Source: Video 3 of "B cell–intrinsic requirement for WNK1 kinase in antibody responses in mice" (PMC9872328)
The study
The authors delete Wnk1 in mouse B cells with tamoxifen-inducible Cre and compare these cells with control B cells in culture and in living mice.

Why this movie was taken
It follows B cells early after immunization, where the B cell follicle meets the T cell zone in the draining popliteal lymph node (pLN). B cells carry the MD4 receptor, specific for hen egg lysozyme (HEL). Control B cells (dye CMAC, blue) and WNK1-deficient, or KO, B cells (dye CMTMR, red) were transferred 1:1 with GFP-expressing OT-II CD4+ T cells (green), specific for ovalbumin (OVA), into mice given HEL-OVA in alum with LPS in the hock 18 h earlier. Unlabelled-specificity (polyclonal) T cells were also transferred but are not shown. Two-photon intravital imaging about 24 h after transfer; stacks of 11 planes every 30 s for about 30 min; clock in min:s. Lines are B cell tracks. Title card first, then a wider view (scale bar 20 µm) and a higher-magnification view (10 µm).

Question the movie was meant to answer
How do control and WNK1-deficient B cells move in this region, and do they differ?

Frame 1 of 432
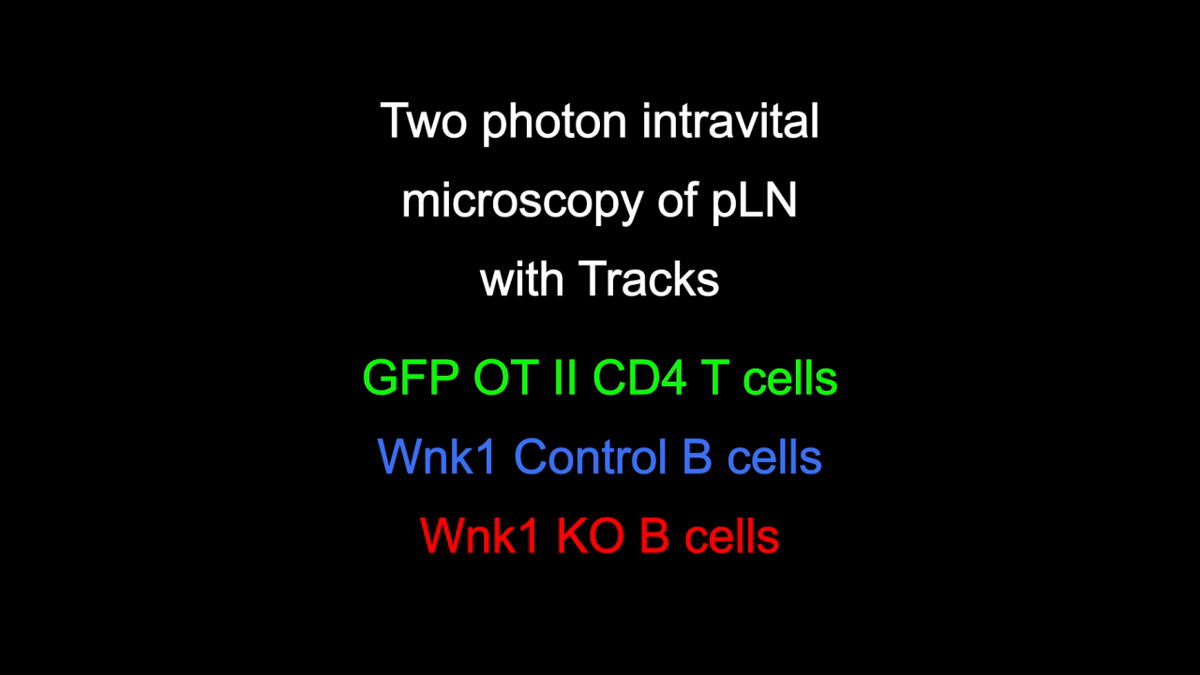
The system is the border between B cell follicle and T cell zone in a draining lymph node, where antigen-activated B cells seek T cell help. MD4 B cells can capture HEL-OVA through their HEL-specific receptor, internalize it and present OVA peptide on MHC class II to OT-II T cells. In other work, antigen-engaged B cells raise CCR7 and EBI2 while keeping CXCR5, so competing chemokine and oxysterol cues bring them to this border, where they crawl by actin-driven protrusion and form mobile pairs with helper T cells.

WNK1 is a kinase that acts through OXSR1 and STK39 to control ion cotransporters. In T cells it supports migration, probably partly through ion and water entry at the leading edge, and restrains integrin adhesion. WNK1-deficient B cells might therefore move more slowly or turn differently. Because CMAC-labelled control and CMTMR-labelled deficient cells share one node, differences should mostly reflect the B cells themselves, although their dyes also differ.

This frame is only a title card naming the three populations, so it shows no cell behaviour yet. By the protocol, the node should be roughly 42 h into the response, with transferred cells resident for about a day; their positions and motility remain to be seen.

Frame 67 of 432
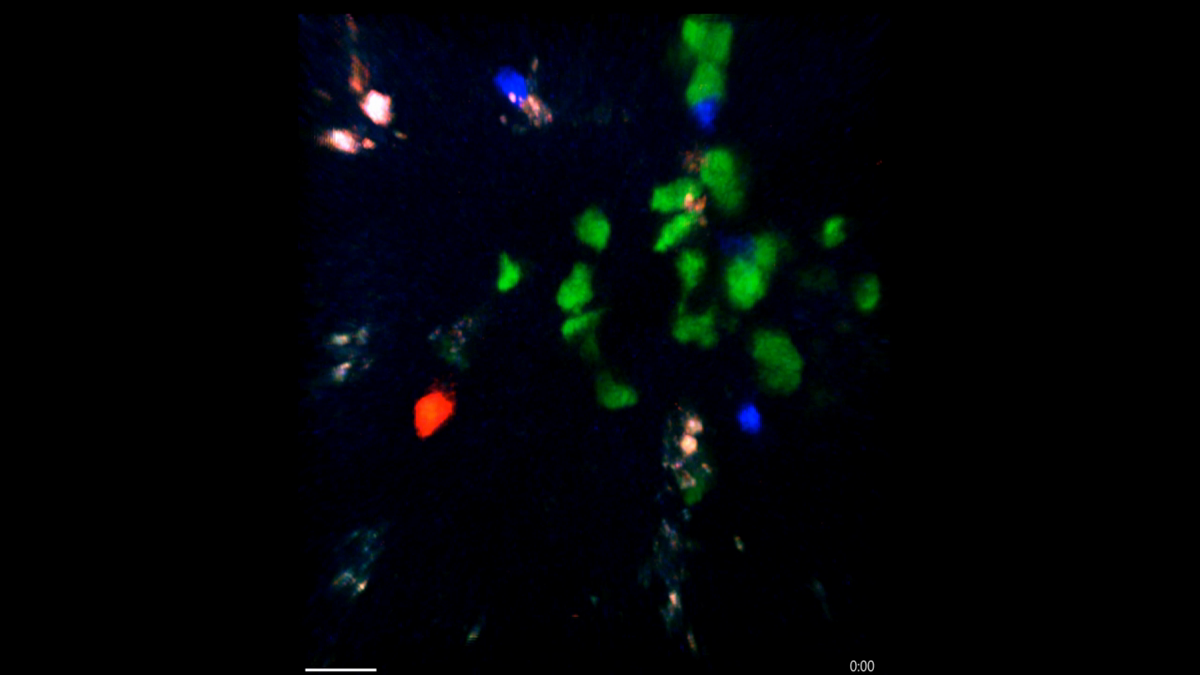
The OT-II T cells have gathered into a loose group, and some control B cells lie against them, as expected where B cells seek help. Many T cells are about 10–15 µm across, large for resting lymphocytes and probably antigen-activated blasts, although touching cells can look like one. Several are elongated or tapered, which suggests crawling. Of about four CMAC-labelled control B cells, two overlap T cells, one dim and probably deeper. These could be cognate pairs, but depth overlap could mimic contact, and only shared movement over time would support pairing.

The one obvious CMTMR-labelled WNK1-deficient B cell sits roughly 40 µm from the nearest clear T cell. One cell cannot show that WNK1 loss impairs positioning. The granular bodies bright in several channels are probably autofluorescent macrophages or stromal cells, some perhaps holding engulfed dye, so they should not be counted as deficient B cells. The clock reads 0:00, so no motility is shown yet.

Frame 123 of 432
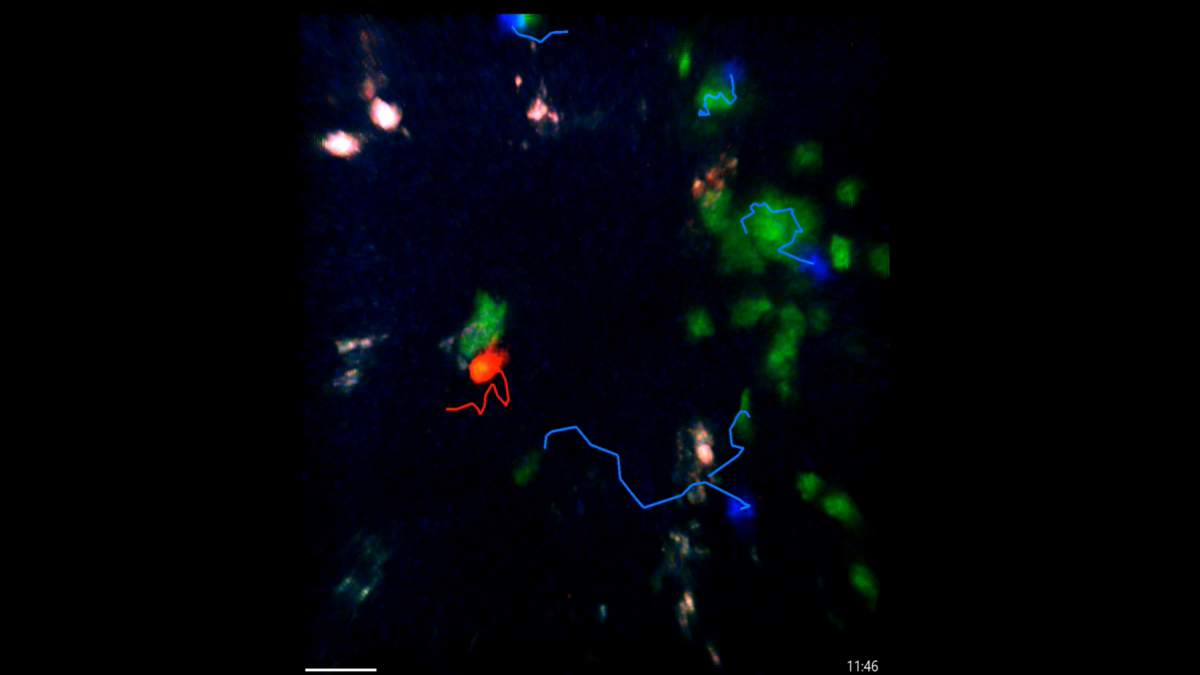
Both B cell types are crawling and meeting helper T cells, but the fastest cell is a control. One control B cell entered the imaged depth by 4:36, touched an OT-II T cell around 5:37–6:08 and then left it behind, covering roughly 80 µm of track in about 7 min (around 11 µm/min). The one deficient cell followed zigzagged over roughly 45–50 µm in nearly 12 min (around 4 µm/min). The autofluorescent cells shifted only about 2 µm overall, so tissue drift cannot explain these paths.

Slow movement is not unique to WNK1 loss: two control cells beside or within the T cell group also turned repeatedly, at about 3–5 µm/min. One stayed against a T cell almost throughout, which supports a cognate pair but does not prove it. The deficient cell met a T cell briefly at 2:03–2:33, and another stayed on it from 8:41, so its earlier separation was temporary. It was slow between those contacts too, which fits impaired protrusion or excess adhesion, but this is one cell; a dim body with the same dye only skimmed the field edge around 8:11–9:12. OT-II cells kept changing shape and position, as actively searching cells would.

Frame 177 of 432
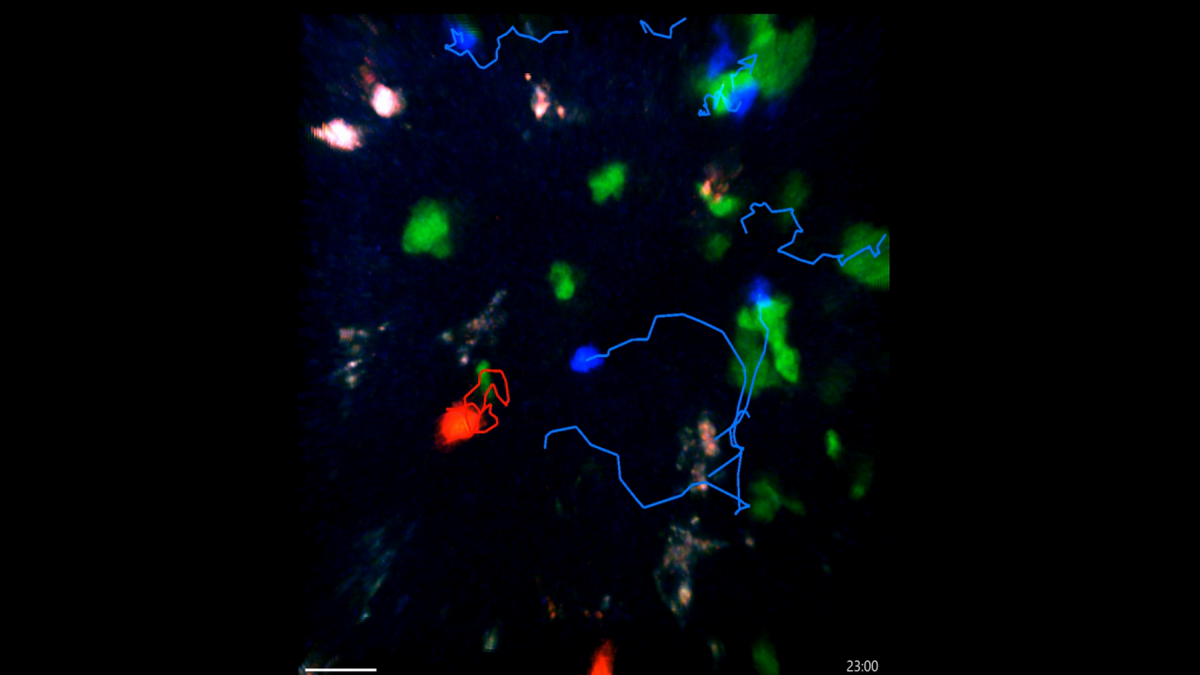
A control B cell appears to be dragging a helper T cell, while the WNK1-deficient cell keeps crawling without getting far. From 11:46 to 19:26 the CMAC-labelled cell near the field edge moved with an OT-II cell trailing it; staying together while moving makes a cognate pair much more likely than depth overlap. In other work, the B cell usually leads such pairs. By 23:00 its partner is no longer clear, having separated or left the imaged depth.

The fast control paused until about 13:48, then travelled nearly 100 µm by 23:00 (about 10 µm/min). Another control followed part of the same route to an OT-II cluster, perhaps guided by shared stroma. The deficient cell lost its T cell by 13:48, met others briefly, and looped within about 20 µm at roughly 4 µm/min. It can still protrude and turn, so WNK1 loss probably limits speed and persistence. Yet a control among T cells moved comparably slowly, and a second deficient cell has only just appeared.

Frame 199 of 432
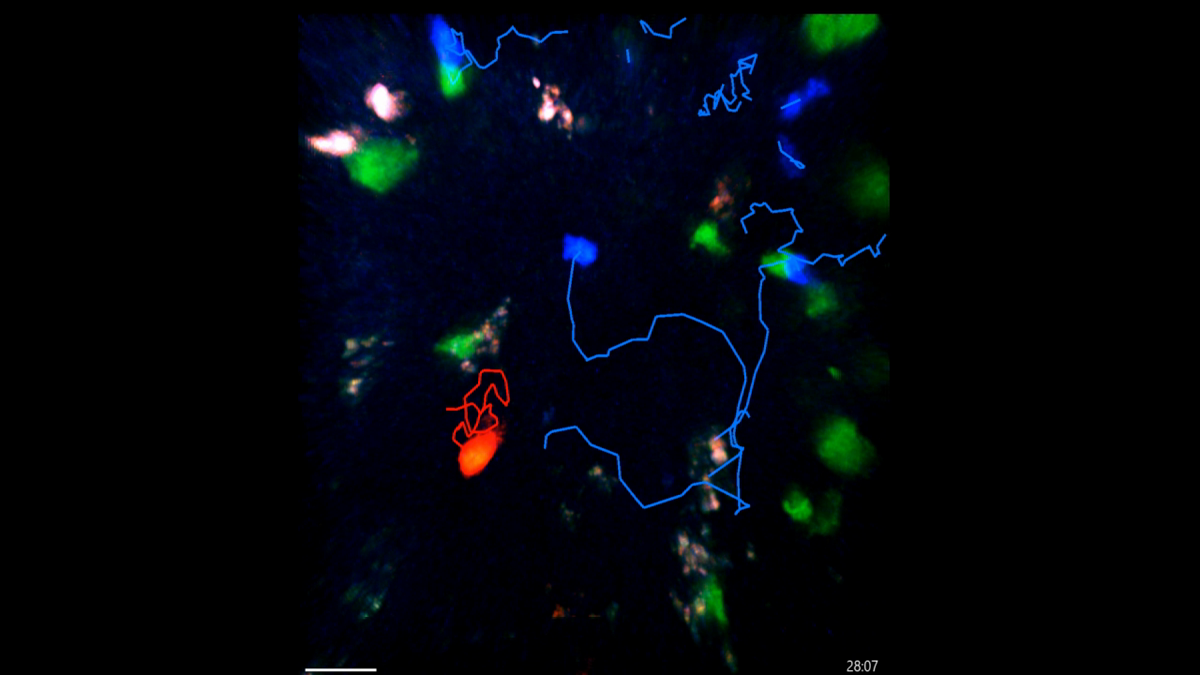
Control B cells are sorting between brief encounters and lasting T cell contacts, and the two that hold a T cell advance little here. The fast control touched an OT-II cell around 24:32–25:34 and had left it by 26:35, covering about 30 µm in 5 min (roughly 6 µm/min). The control that had followed its route instead kept an OT-II cell against it from 23:00 to 28:07, advancing only about 15 µm, with the T cell behind it once it turned. That shared movement supports a cognate pair, probably held by peptide–MHC recognition and integrin adhesion. Another control near the field edge overlapped a T cell from about 23:31 onward. These pairs do not show that a T cell itself slows its partner, since they also sat among crowded cells. The crowded group broke up: one OT-II cell lay between two controls at 25:34, but neither held it by 28:07.

The WNK1-deficient cell still looped within about 10 µm, at roughly 3 µm/min, with no T cell visibly attached after 23:00. T cell engagement therefore cannot readily explain its slowness here, which favours an intrinsic defect. The second deficient cell has left view, so this still rests on one cell.

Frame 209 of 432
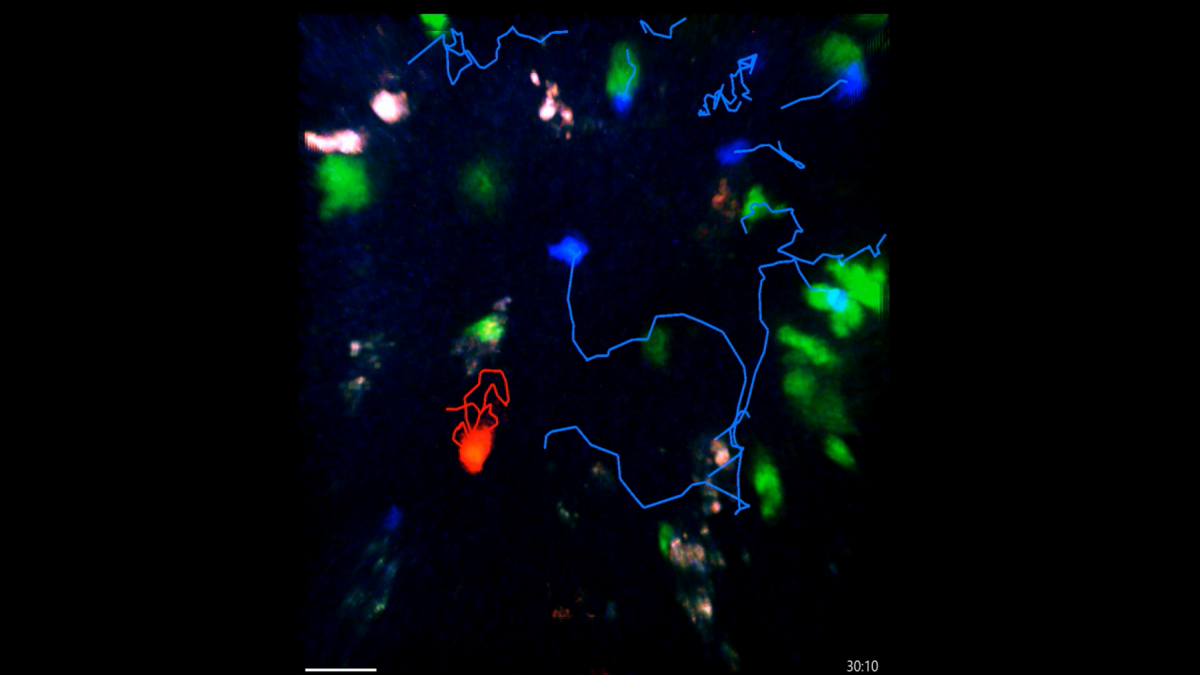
Control B cells keep moving while they hold T cells, and at least three now appear to lead an OT-II cell. The pair followed earlier advanced about 15 µm in 2 min (roughly 7 µm/min), T cell still behind, into a larger OT-II group, so the B cell may now contact several helpers. A second control crossed the field edge ahead of its T cell and was gone by 30:10, when only the T cell remained in view, strengthening that pairing. A third control has come into the imaged depth with a T cell trailing. The B cell's protrusion probably provides the traction, while peptide–MHC recognition and adhesion probably hold the T cell.

The formerly fast control, with no T cell visible, nearly stopped (about 3 µm) yet kept reshaping. Speed therefore does not simply follow whether a control holds a T cell. The WNK1-deficient cell also barely moved (about 2 µm). Since controls can pause alone too, only its persistently low displacement sets it apart, and one cell cannot establish an intrinsic defect.

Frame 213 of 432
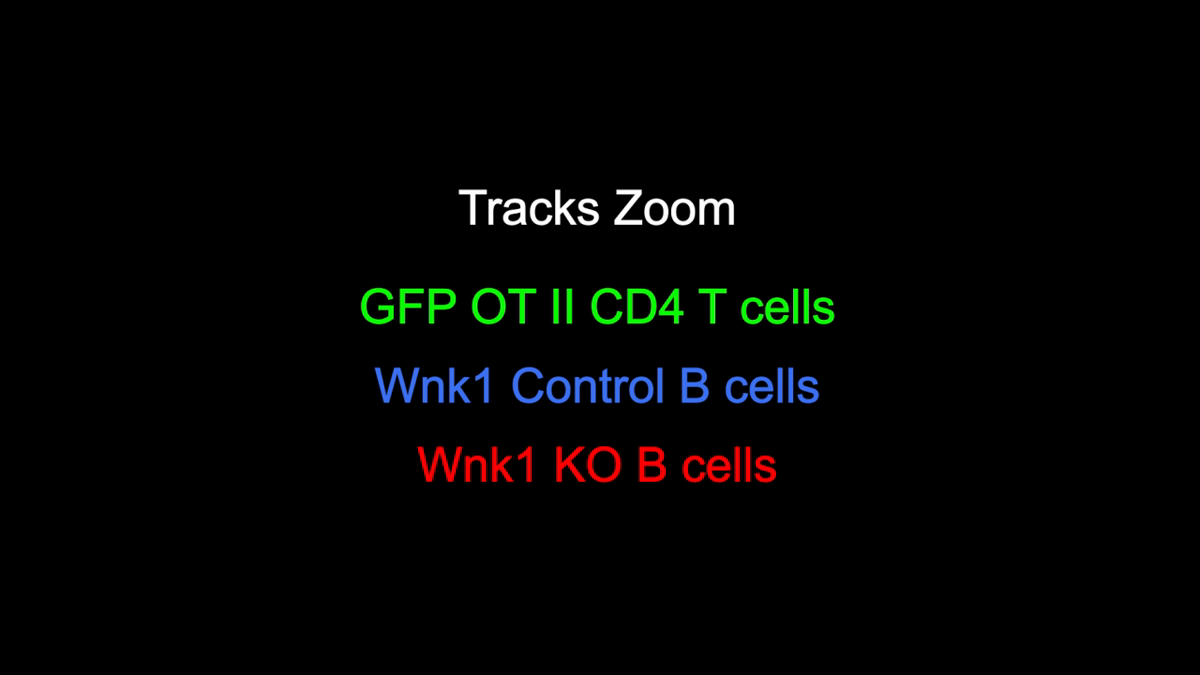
The B cells cannot be followed here, because this is a title card that ends the wider view and introduces the higher-magnification one; it adds no cell behaviour. By 30:10, the WNK1-deficient cell had covered roughly 125 µm of path at about 4 µm/min, folded into an area about 25 µm across. Two controls did far more: one covered over 200 µm (about 8–9 µm/min) and spread over some 90 µm, and another ended about 50 µm from its start at nearly 8 µm/min. Four other controls, most of them among or holding T cells, averaged only about 3–5 µm/min, and one of these was as compact as the deficient cell. Control B cells can therefore alternate between searching, pausing and leading a T cell, whereas the one deficient cell followed throughout kept protruding and turning without travelling far.

The closer view may show whether that cell fails to keep one leading edge, which would fit poor ion and water entry at the front, or stays anchored at its rear, which would fit excess integrin adhesion. If it magnifies the same recording, as the label suggests but does not prove, it will show the same cells in more detail and will not be an independent test of the difference.

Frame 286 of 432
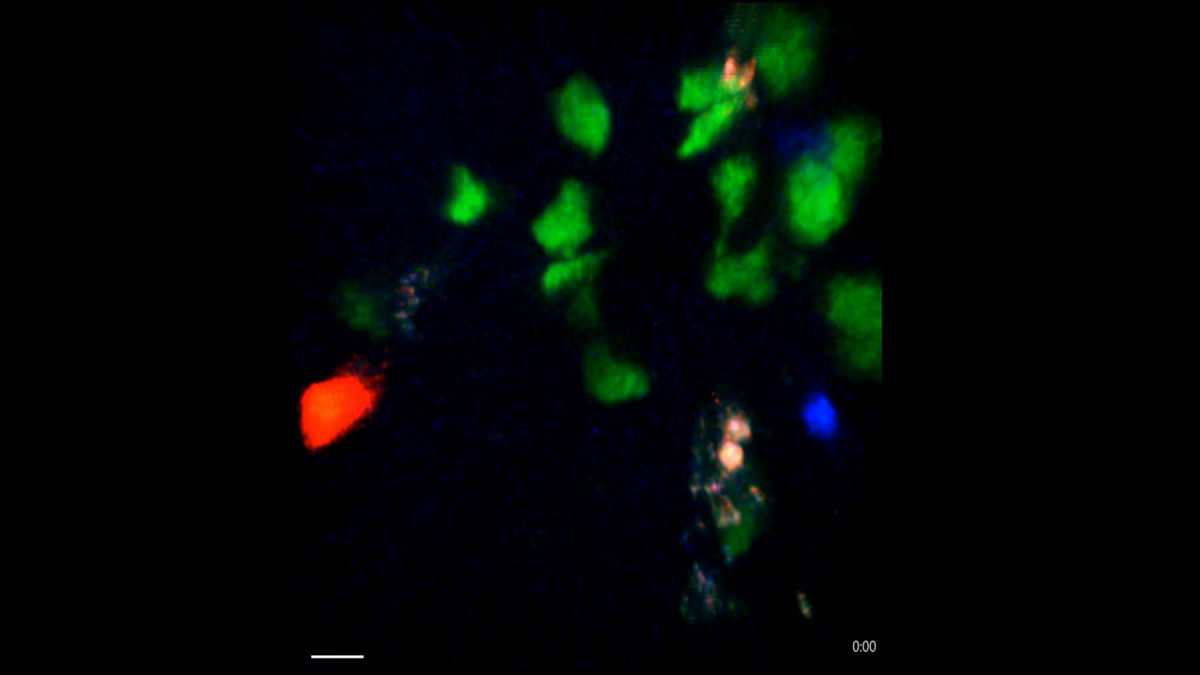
The clock is back at 0:00 and the layout resembles the earlier start: one WNK1-deficient B cell lies about 35–45 µm from the nearest bright OT-II T cell, and two controls are visible, one dim and overlapping T cells. This is therefore probably the same recording enlarged, so it adds detail rather than another test, and no movement can be judged yet.

The deficient cell is wedge-shaped with a faint fringe on its inner side, so WNK1 loss has not simply left it round. The fringe could be a leading protrusion or an attached rear; its direction of travel should tell. A dim, probably deeper T cell lies only about 20 µm away, so help was closer than my first separation estimate implied.

The deficient cell measures roughly 14–18 µm, the bright control about 7–9 µm. Blasting, bright dye or a control only partly in the imaged depth could explain this, so it is not evidence that WNK1 loss enlarges B cells. Two OT-II cells appear linked by a thin process, perhaps a trailing uropod.

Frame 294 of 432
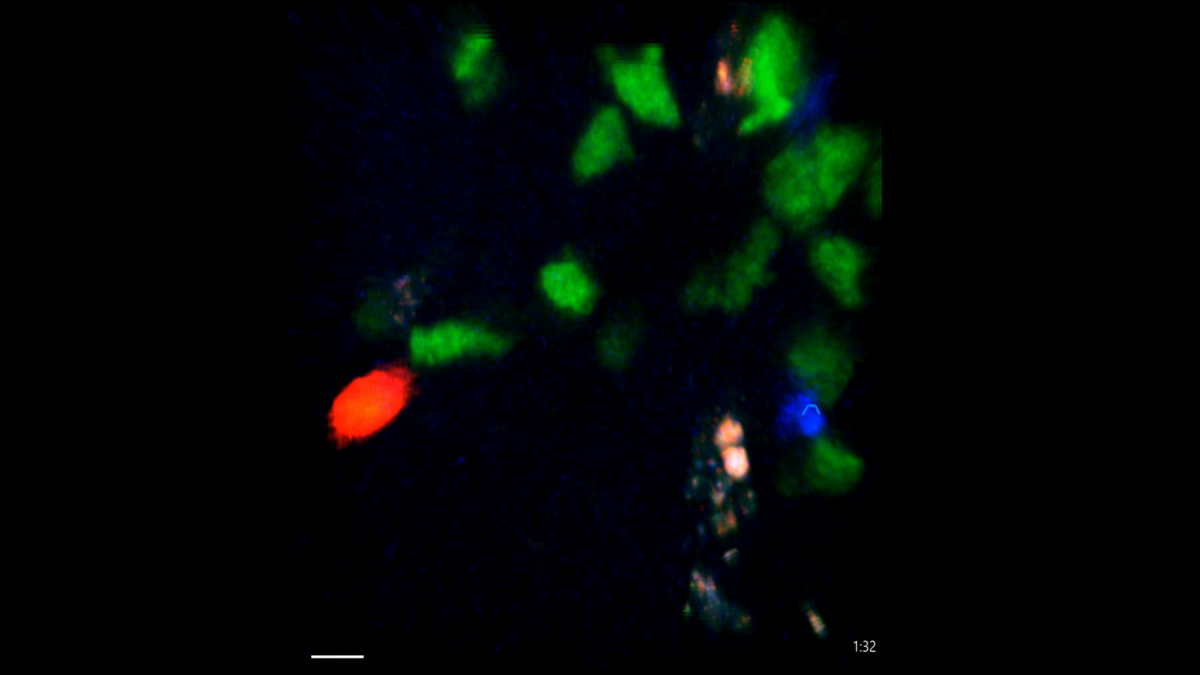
The WNK1-deficient B cell crawls toward the T cells, and its fringed side leads, so the fringe was probably a leading protrusion rather than an attached rear. The cell stretched with little net advance by 0:31, its outer end tapering, then moved about 3 µm in each of the next two intervals and rounded into an oval (roughly 4 µm/min overall). Its rear therefore releases here, which weakens firm rear anchoring as the explanation, although one short run cannot exclude excess adhesion.

The OT-II cells do most of the searching. One, probably traceable from the central group, covered about 25 µm (around 16 µm/min) and nearly meets the deficient cell. Another crawled past the autofluorescent cell to the bright control, now flanked by two T cells. That control shifted only about 3–4 µm, no faster than the deficient cell, so a short interval does not separate the genotypes. No contact here is yet a proven cognate pair.

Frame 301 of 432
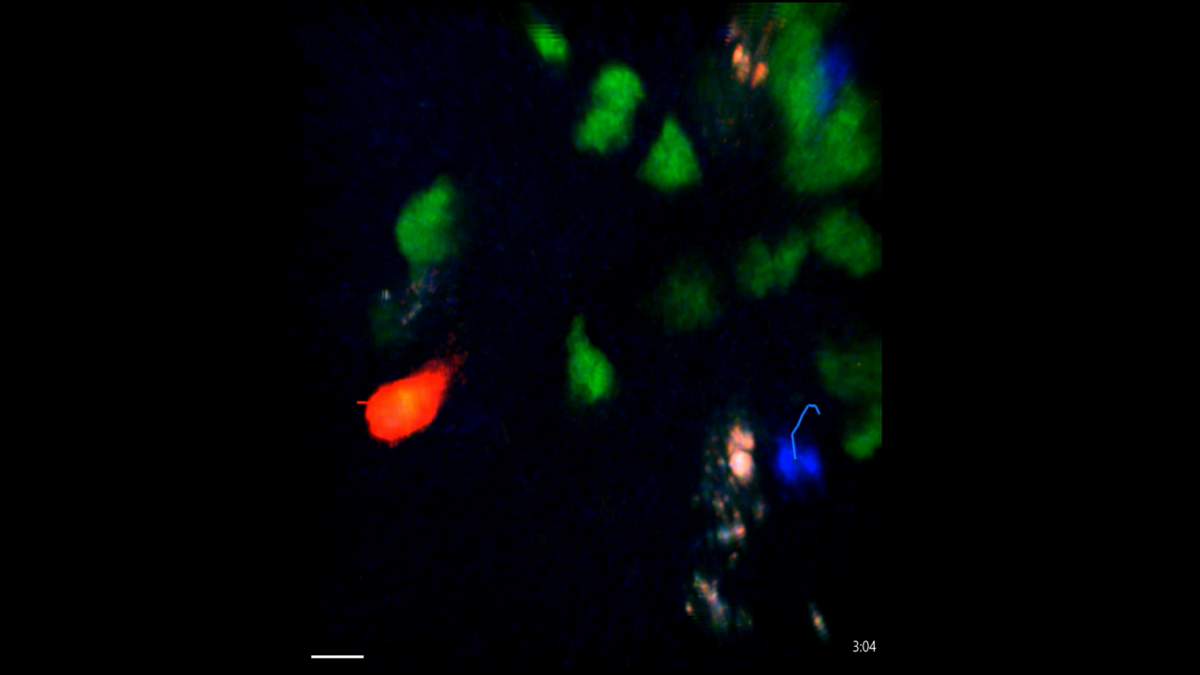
The WNK1-deficient B cell meets a helper T cell but does not keep it. The approaching OT-II cell overlapped the B cell's leading tip at 2:03 while its own rear still stretched back the way it came. It then branched away along the neighbouring autofluorescent cell, still touching at 2:33, and by 3:04 had rounded up about 20 µm away, having moved about 20 µm in the last minute and most of that in the last 30 s. A contact of a minute or less looks like scanning, in which too little peptide–MHC was probably recognized to trigger a stop.

The B cell neither followed nor stopped. Its body advanced about 7 µm (4–5 µm/min), and by 3:04 its front had drawn into a narrow protrusion, so without WNK1 it can still hold one leading edge for a few minutes.

The bright control also lost both flanking T cells, moving about 9 µm (around 6 µm/min) as they parted. Brief contacts are therefore not specific to WNK1 loss, and the speeds still differ little.

